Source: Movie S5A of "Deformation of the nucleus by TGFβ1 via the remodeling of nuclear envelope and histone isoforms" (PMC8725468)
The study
The authors treat cultured human cells, mainly the Huh7 hepatocellular carcinoma line, with the cytokine TGFβ1 and examine the nucleus, including its envelope, lamins and chromatin, by live imaging, immunostaining and gene depletion.

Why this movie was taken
It follows a soluble nuclear-localising protein together with lamin A in living Huh7 cells treated with TGFβ1. Green is GFP-NLS, GFP carrying the SV40 nuclear localisation sequence, used to track where nuclear-residing proteins are. Red is mCherry-tagged lamin A, a nuclear lamina protein. The cells also carry CFP-H2B to mark chromatin, but that channel is not shown in this version. Single panel, confocal; the matching figure images are sums of z-stacks. Recording began after 24 h of TGFβ1; the printed clock starts at 0 and runs to 3 h 10 min, with 20 frames about 10 min apart. Scale bar 10 µm.

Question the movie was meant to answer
Where are GFP-NLS and lamin A in TGFβ1-treated cells over time, and does the distribution of either one change?

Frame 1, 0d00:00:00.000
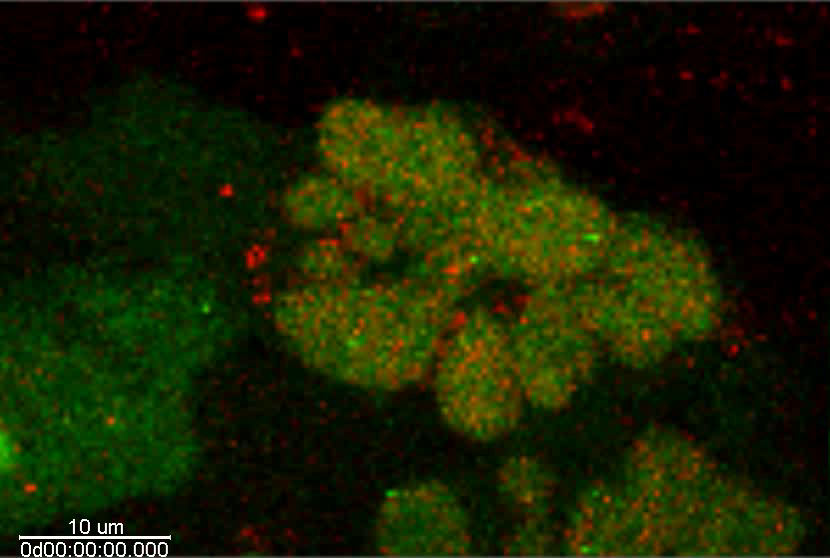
Huh7 nuclei normally keep their contents separate by an envelope whose pores let importins carry in NLS-bearing proteins, while lamins A/C and B-type lamins form a meshwork under the inner membrane that sets nuclear shape and stiffness. GFP-NLS therefore reports two things at once, active import and an intact barrier: if the envelope ruptures, it should spill into the cytoplasm. mCherry-lamin A reports where the lamina protein itself goes. The experiment asks whether either distribution shifts after a day of TGFβ1, a cytokine that drives epithelial-mesenchymal change and, in some hepatocyte-derived cells, growth arrest or death.

The central nucleus is already grossly misshapen, about 30 µm across and divided into rounded lobes around dark gaps. GFP-NLS fills the lobes and is far weaker just outside, so most of them probably still import and retain protein. Lamin A shares the lobes as a grainy signal without a clear rim, which could reflect a nucleoplasmic pool or lamina above and below in a summed stack; small lamin A-rich spots lie in the gaps and nearby. Separate rounded bodies below may be micronuclei or another lobed nucleus. The neighbouring cell has GFP-NLS spread broadly with little lamin A, perhaps leakage into its cytoplasm, though one frame cannot establish that.

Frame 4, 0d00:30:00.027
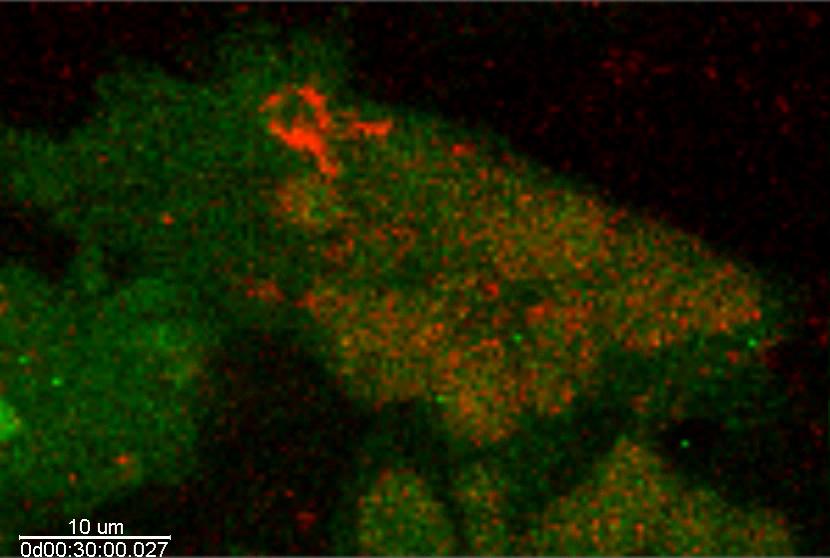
The central nucleus has lost its barrier, most likely by envelope rupture at its uppermost lobe. For 20 minutes the lobes shifted but held GFP-NLS about threefold above the cytoplasm, while that lobe became a rounder, protruding dome; within the next 10 minutes GFP-NLS spread out, the ratio fell to about 1.2 and lobe borders blurred. Loss across several lobes at once suggests connected interiors. Lamin A behaves differently: most stays with the remaining lobes, while an intense open ring with two trailing strands appears at the tip of the upper lobe. The version of this recording that includes CFP-H2B shows uncondensed chromatin inside the ring, continuous with a now narrower lobe, so the lobe has partly collapsed rather than vanished, and mitotic breakdown fits poorly. In other cells, BAF recruits mobile, nucleoplasmic A-type lamins to rupture sites [PMC8909658], so the ring could be recruited lamin A, or the lobe's collapsed lamina.

The nuclei below still hold GFP-NLS above their surroundings, so the failure is local. The dim area beside the ruptured lobe brightened with the leak, so part of what I assigned to the neighbour is probably this cell's cytoplasm.

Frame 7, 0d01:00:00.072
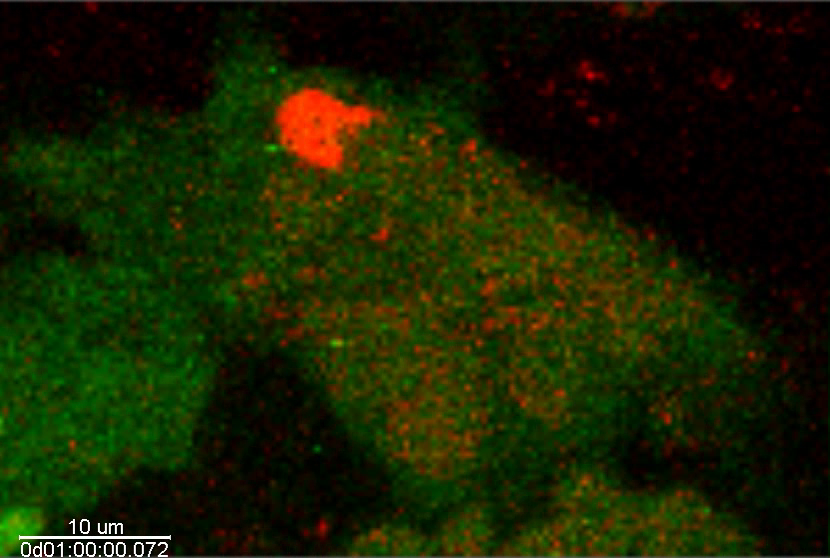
The ruptured nucleus keeps gathering lamin A on the tip of the failed upper lobe without restoring its barrier. The open ring becomes a bowl-shaped sheet by 40 minutes, fills out by 50, and by 60 is a nearly solid mass about 5 µm across with a short arm. Growth is steepest before 50 minutes, then its outline levels off. Since it fills in over this span, recruitment now fits better than simply collapsed lobe lamina. The other lobes lose roughly a fifth of their lamin A, about evenly near and far from the mass, as a shared mobile pool would. A faint lamin A signal also rises in this cell's cytoplasm from about 40 minutes but not in the neighbour's, so some has probably leaked out. Saturation prevents a proper tally. The H2B version of this recording shows chromatin beneath the mass, so lamin A coating chromatin through BAF is plausible, though BAF is not reported.

GFP-NLS stays spread, only 10 to 20 percent higher in the lobes than outside. Ruptures in other cells last from a few minutes to about an hour [PMC8750110], so half an hour without clear recovery is not unusual: the breach may still be open, or import may not yet have overcome the leak. The nuclei below still retain GFP-NLS.

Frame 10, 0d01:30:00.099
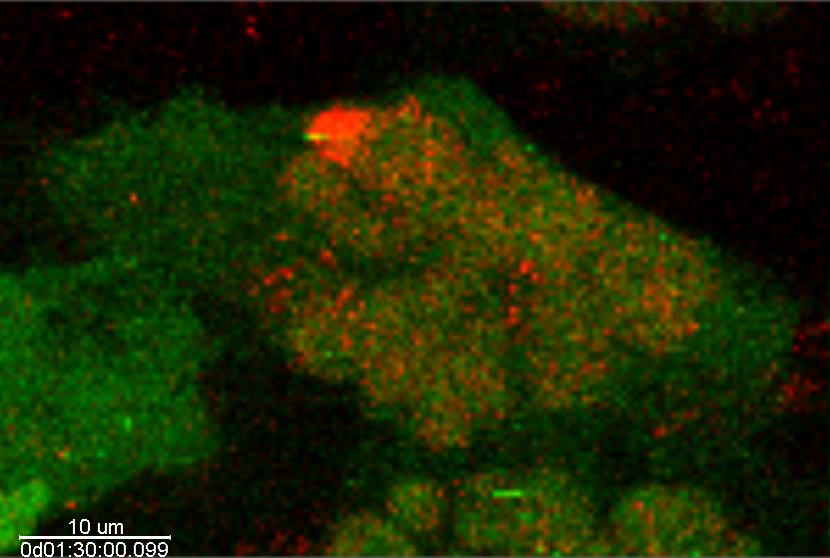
The ruptured nucleus is now regaining its barrier, about an hour after it failed. At 70 minutes the lower lobes begin to stand out, and by 80 to 90 minutes GFP-NLS is again higher in most lobes, about 1.4 times the surrounding cytoplasm against 1.1 at 60 minutes. This suggests that the breach has at least partly sealed and importins can rebuild the gradient, though the ratio was near three before rupture and substantial GFP-NLS remains outside. The intact nuclei below also brighten, so the ratio is better evidence than brightness.

Lamin A reverses course too. The mass nearly holds its size until 70 minutes, then shrinks by almost half to a wedge about 4 µm across, set against small rounded lobes at the failed site, while the other lobes regain lamin A, back to about their starting level by 90. Release from the mass could supply them. Lamin A carries its own NLS, and its faint cytoplasmic signal begins to fall by 90 minutes, so re-import of leaked protein probably contributes. The wedge is what remains of the patch at the failed site.

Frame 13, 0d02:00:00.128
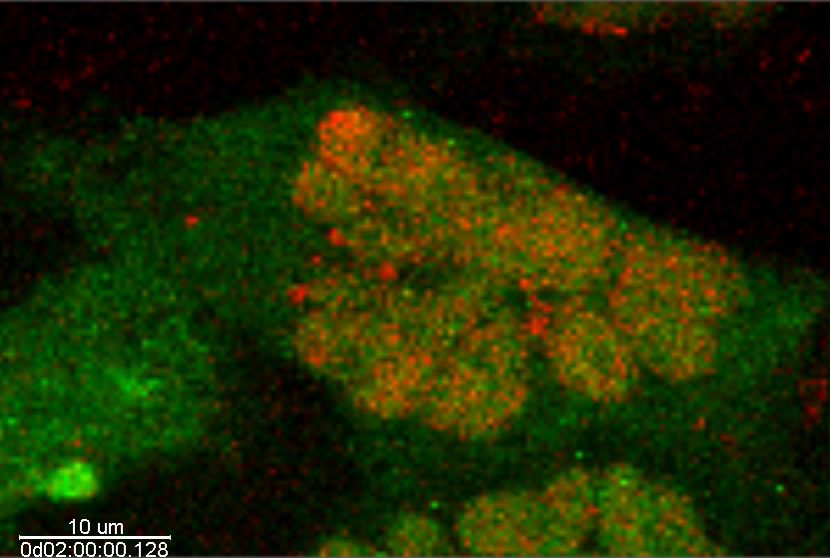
The nucleus continues to recover as import catches up with the leak. GFP-NLS rises from about 1.4 to nearly 1.6 times the adjacent cytoplasm, and by 110 to 120 minutes the lobes farthest from the rupture are round and separated by clear clefts, so the barrier is now holding well enough for importins to refill them. This is only half the threefold contrast seen before rupture, and the cytoplasm still carries GFP-NLS, so recovery is incomplete.

The lamin A patch is dissolving into nuclear structure. It is still a dense though smaller wedge at 100 minutes, loosens into a grainy cap by 110, and at 120 is a rounded lobe about 4 µm across, with GFP-NLS visible within it and lamin A about twice the level elsewhere. This makes the wedge a temporary patch. Lamin A also looks stronger in the other lobes, but the intact nuclei below brighten over the same half hour, so release from the patch is likely without being measurable from that gain. This cell's faint cytoplasmic lamin A continues to fall, which supports re-import. Small lamin A-rich spots remain in the clefts, so not all of it rejoins the lobes. The lobed shape survives the repair.

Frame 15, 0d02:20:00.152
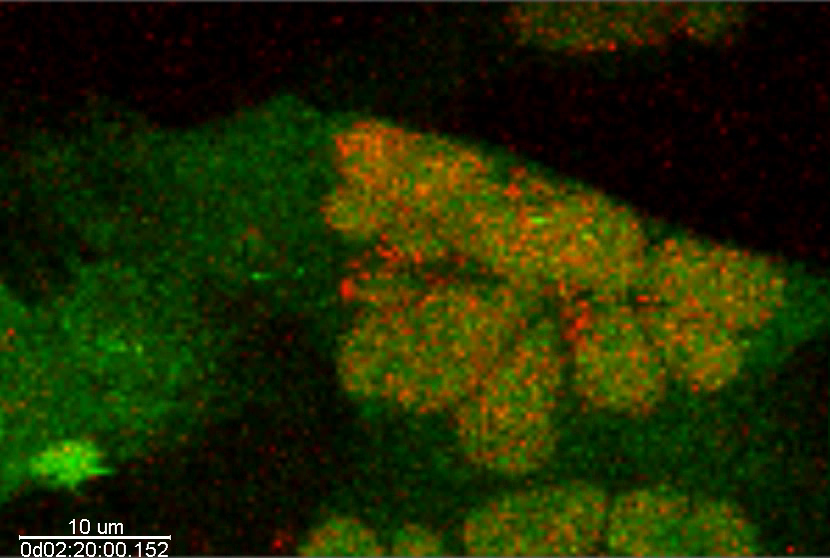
The repaired nucleus is holding its barrier while its lobes keep remodelling. GFP-NLS stays about 1.6 times the cytoplasm, and the clefts sharpen by 140 minutes, so import and retention persist. The cytoplasm still carries GFP-NLS, either because of slow clearance or because this small protein (about 30 kDa) can diffuse back through pores.

The rebuilt upper lobe is losing its lamin A excess. It is still a lamin A-rich dome at 130 minutes, peaking near twice the level of the other lobes, but by 140 the peak is about 1.7 times and confined mainly to its outer corner, only a little above the brightest patches elsewhere. This supports the temporary-patch reading, with lamin A probably returning to the shared pool. The lamin A-rich spots in the clefts persist, so they probably exchange more slowly.

Meanwhile, a lower lobe pushes out by 130 minutes and becomes a separate-looking finger about 6 µm wide by 140. A bulge also preceded the rupture, but this one shows no fresh leak or lamin A aggregate. Cytoskeletal force on a weak lamina is one possible cause.

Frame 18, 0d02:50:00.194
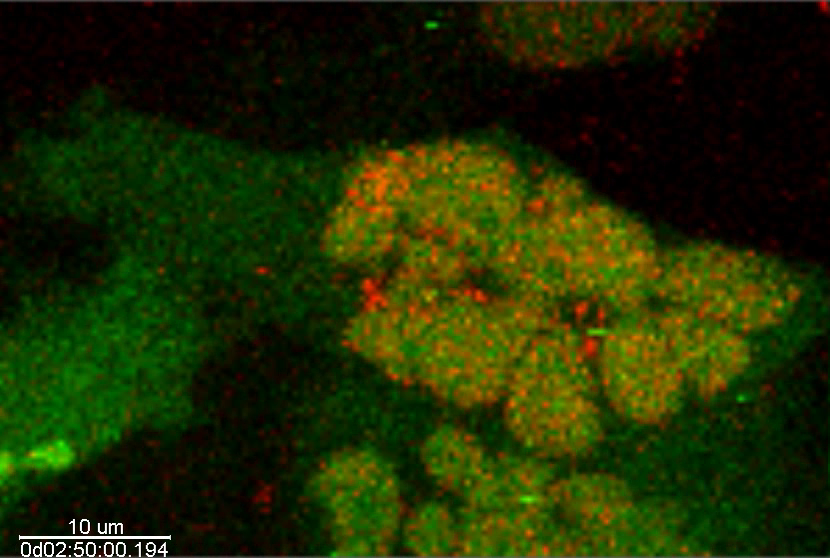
The repaired nucleus keeps its barrier intact while its shape goes on changing, so import recovery and shape recovery are separate here. GFP-NLS stays concentrated in all lobes, with some still in the cytoplasm, and no new lamin A mass forms. The lower finger stays attached, reaching downward until 160 minutes, then drawing back into a ball about 6 µm wide by 170. A protruding lobe is therefore not enough to cause rupture.

The upper lobes, flattened along a taut cell edge at 140 minutes, round into a dome by 160 as that edge curves over them. Reduced cortical tension or compression is a plausible cause, though actin is not labelled.

Slight lamin A enrichment lingers at the repaired corner, so equalisation there is incomplete. The cleft spots move with the lobes without dissolving, supporting slow exchange. The group below reveals more rounded lobes, one about 4 µm across, with GFP-NLS retained; remodelling or movement into view could explain this.

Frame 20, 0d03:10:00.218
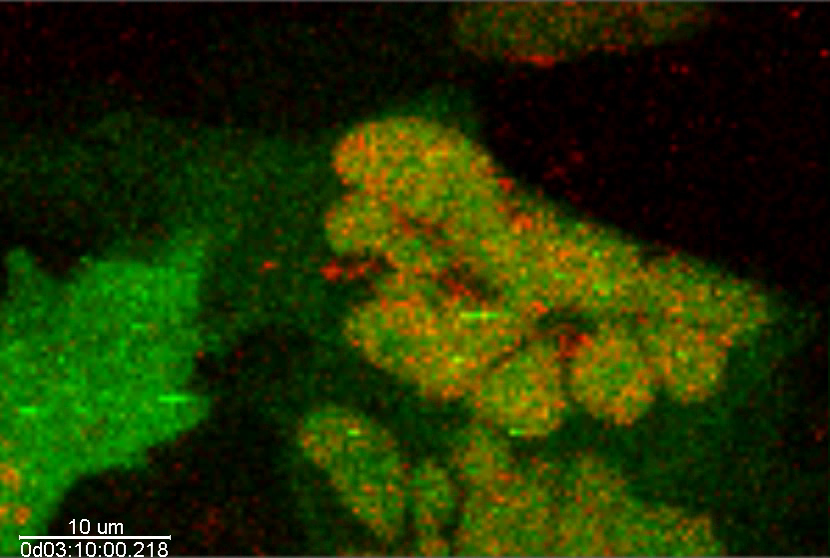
The neighbouring cell now fills with cytoplasmic GFP-NLS, which suggests its own nucleus is leaking. At 170 minutes a small body at its margin holds more than twice the GFP-NLS of its cytoplasm. By 180 that contrast falls as the cytoplasm brightens by about a third, and by 190 the cytoplasm is brighter still, while lamin A-rich bodies beside it show no clear GFP-NLS excess. That resembles the first rupture, but its nucleus lies mostly out of view. The intact nuclei below hardly brighten over these 20 minutes, so this is not a general change. Retraction into a thicker cell could contribute, although the part in view does not shrink as it brightens. This sharp boundary confirms a separate cell with cytoplasmic GFP-NLS, as I first suspected.

The repaired nucleus keeps its barrier: GFP-NLS rises to about 2.4 times the adjacent cytoplasm, approaching the threefold contrast before rupture, and its cytoplasm dims on the neighbour's side, consistent with clearance or local thinning. Its upper lobes stretch into a taller dome along the inward-curving cell edge without rupturing. Lamin A there nearly matches the other lobes, while the cleft spots persist. Recovery has largely restored compartments, but not a smooth nuclear shape.

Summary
Nuclear pores and importins concentrate GFP-NLS in Huh7 nuclei, an intact envelope retains it, and lamin A belongs to the lamina supporting that envelope. At the start the central nucleus was already deeply lobed but held GFP-NLS about threefold above its cytoplasm. Between 20 and 30 minutes it probably ruptured at its uppermost lobe: GFP-NLS spread into the cytoplasm while lamin A formed an open ring with trailing strands at that lobe's tip. By 60 minutes lamin A had filled into a mass about 5 µm across, the other lobes had lost roughly a fifth of theirs, a little had appeared in the cytoplasm, and GFP-NLS remained spread through the cell. From about 70 minutes the lobes regained GFP-NLS and lamin A, the mass shrank from 80, and by 120 minutes a lamin A-rich lobe containing GFP-NLS occupied the site. That excess was mostly gone by 150 minutes, apart from slight corner enrichment. Lobes kept changing shape to 190 minutes without another visible rupture of this nucleus. A neighbouring cell's cytoplasm brightened with GFP-NLS from 180 minutes.

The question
Both distributions change, and largely reversibly. GFP-NLS goes from nuclear (0 minutes, nuclear-to-cytoplasmic ratio about 3) to nucleus plus cytoplasm (30 to 60, about 1.1 to 1.2), then becomes concentrated in the lobes again (1.4 at 90, 2.4 at 190). Lamin A goes from all lobes (0) to one dense local mass plus weakened lobes and faint cytoplasm (60), then returns to near-even distribution (150 to 190). The 0, 60, 120 and 150 minute frames show this best. The movie answers clearly for one nucleus; the nuclei below stayed intact. Companion TGFβ1 recordings support generality: in two of them lamin A also gathers on a protruding lobe, thins in the rest of that lobed nucleus and later disperses over hours. An untreated recording shows mostly smooth, oval nuclei without deep lobes, but carries only H2B, so rupture frequency without TGFβ1 is unknown. All nuclei in view brighten over time, so ratios are safer than intensities; saturation and expressed, tagged lamin A also limit quantification.

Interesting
First, the lamin A mass seems to be a temporary patch that becomes part of a refilled lobe. I am confident of the sequence, but less so of the source and function. The H2B version of this recording shows chromatin under the mass, which fits binding to exposed chromatin without proving it. Photoconvertible lamin A would trace where it comes from and goes; BAF depletion would test what recruits it. In a companion recording the lobe that later gains a lamin A ring is poor in lamin B1, so local lamin B1 loss may mark where rupture starts.

Second, one local failure drained lobes across the whole nucleus, and lamin A thinned about evenly among them, suggesting that they share a continuous interior. I am fairly sure, although simultaneous ruptures are possible. Bleaching GFP-NLS repeatedly in one lobe of an intact nucleus should deplete the others if they connect.

Third, the neighbour had cytoplasmic GFP-NLS at the start and much more at the end, as a small GFP-NLS-rich body lost its contrast. It may rupture repeatedly, but confidence is low because its nucleus is mostly out of view. Its visible area did not shrink, so compaction alone is a weaker explanation. Wider, longer z-stacks with a cytoplasmic volume marker and an envelope-breach reporter such as cGAS, in treated and untreated cells, would tell.

